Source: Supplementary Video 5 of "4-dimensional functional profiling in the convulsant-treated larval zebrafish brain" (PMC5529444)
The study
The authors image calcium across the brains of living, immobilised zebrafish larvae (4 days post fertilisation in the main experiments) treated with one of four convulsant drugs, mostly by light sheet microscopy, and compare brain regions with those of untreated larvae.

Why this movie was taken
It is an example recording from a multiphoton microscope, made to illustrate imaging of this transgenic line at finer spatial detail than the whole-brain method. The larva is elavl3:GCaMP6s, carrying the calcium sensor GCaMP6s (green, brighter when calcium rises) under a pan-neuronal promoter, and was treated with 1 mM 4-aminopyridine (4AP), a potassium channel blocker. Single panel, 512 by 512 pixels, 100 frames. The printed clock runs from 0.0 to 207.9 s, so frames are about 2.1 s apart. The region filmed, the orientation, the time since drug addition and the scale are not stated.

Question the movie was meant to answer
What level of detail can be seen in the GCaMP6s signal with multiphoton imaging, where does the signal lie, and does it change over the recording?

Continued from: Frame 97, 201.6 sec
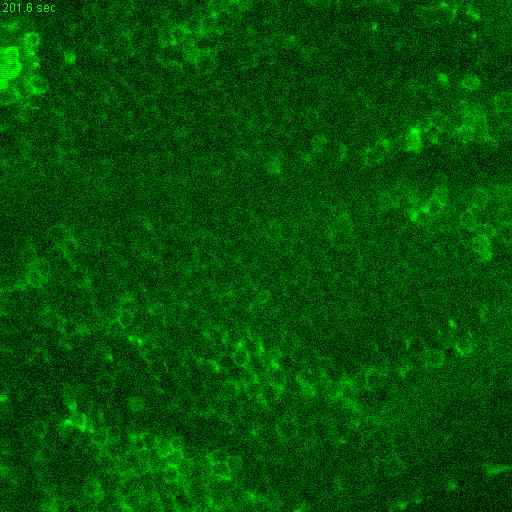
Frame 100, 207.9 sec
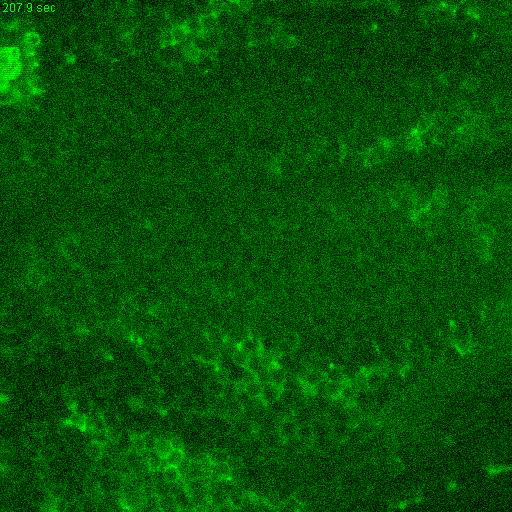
The last activity decays, and no new shared discharge appears before the recording ends. The remaining neurons flanking the gap fade step by step without moving sideways, as calcium returns toward rest. The filled body, still bright at 203.7 s, weakens to a dim patch, and a round soma farther out thins to a faint outline. Their slow fall after a rapid rise is what GCaMP6s would show once firing stops.

Some cells change in shape as well as brightness. Across the gap, a small dark-centred outline shows under two bright spots at 205.8 s, and the ring beside the bright edge cluster becomes a ragged patch. A slow drift in depth over tens of seconds probably contributes to these, since cell outlines also turn over gradually during quiet spells.

The discharges at 172 and 189 s began about 17 s apart, but no third follows by 207.9 s, which gives no support for a regular rhythm. The movie resolves single somata and shows calcium rising and falling in them, but with one drug-treated larva and no baseline, the firing cannot be credited to 4AP alone.

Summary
Neurons in this larval brain lie as soma-packed bands beside a cell-poor strip, with smoother tissue, probably neuropil, around them. Firing admits calcium, which brightens GCaMP6s in the cytoplasm; 4AP slows repolarisation and, in other work, makes larval brains hyperexcitable, with frequent low-amplitude calcium transients (PMC6424556). The recording probably opens during a shared discharge, which fades by about 10 s. Further shared rises begin at 48.3, about 98.7 to 100.8 (weaker), 172.2 and 189.0 s. Each rises over one to three frames and falls over several seconds, with time constants of roughly 4 to 9 s, as GCaMP6s should. During the sharp rises at 48, 172 and 189 s, over 90% of the small structures already visible in the bands stay in place, against 20 to 35% expected by chance, and the tissue shifts sideways by no more than a tenth of a pixel. Calcium is therefore the most likely cause. Slow drift in depth also turns over some outlines across minutes, and a small tilt cannot be excluded locally. Between events, single neurons fire on separate schedules.

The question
Level of detail is clear: single neurons are resolved as bright rims around dark nuclei, and some larger processes are visible, but individual synapses and fine neurites are not (0.0, 29.4 and 182.7 s). Location is clear at the cellular level: the brightest signal lies mainly in somatic cytoplasm, with weaker, diffuse signal in probable neuropil; the brain region is not stated. The signal changes over the recording, in shared events and in single cells, and most of this probably reports calcium. The frames are adjusted to one average brightness, so gaps darken when many cells brighten, and total or neuropil changes cannot be measured. With no untreated recording of this kind and no drug-free baseline, no event can be attributed to 4AP.

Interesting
Many of the same neurons light at 0, 172 and 189 s, but the opening and 48 s events involve largely different cells. Separate ensembles could be recruited by different triggers; confidence is moderate, because depth differs slightly over minutes. Fast volumetric imaging with a calcium-insensitive marker and electrical recording, before and after 4AP, would test it.

The far-edge cluster beyond the central outer cluster becomes clear several seconds after the bands light, at 54.6 to 56.7, 182.7 and 201.6 s. Delayed recruitment or release from inhibition could do this, but so could a tilt that recurs with each discharge; confidence is low to moderate. Stimulating the bands while imaging both regions, with movement blocked, would separate these.

The edge cluster away from the gap is faint at 0.0 s, gains a very bright soma within one frame at 77.7 s, widens from about 111 s and holds a large, filled body ringed by smaller cells at 207.9 s. This could be sustained high calcium, an injured cell whose nucleus contains sensor, or a strongly expressing cell entering the plane. Confidence is low. A z-stack, nuclear marker and viability dye would help.

Single neurons also brighten repeatedly: a cell beside the gap flashes at 48, 77.7 and 197 s in the same place, evidence of repeated local firing, with moderate confidence.

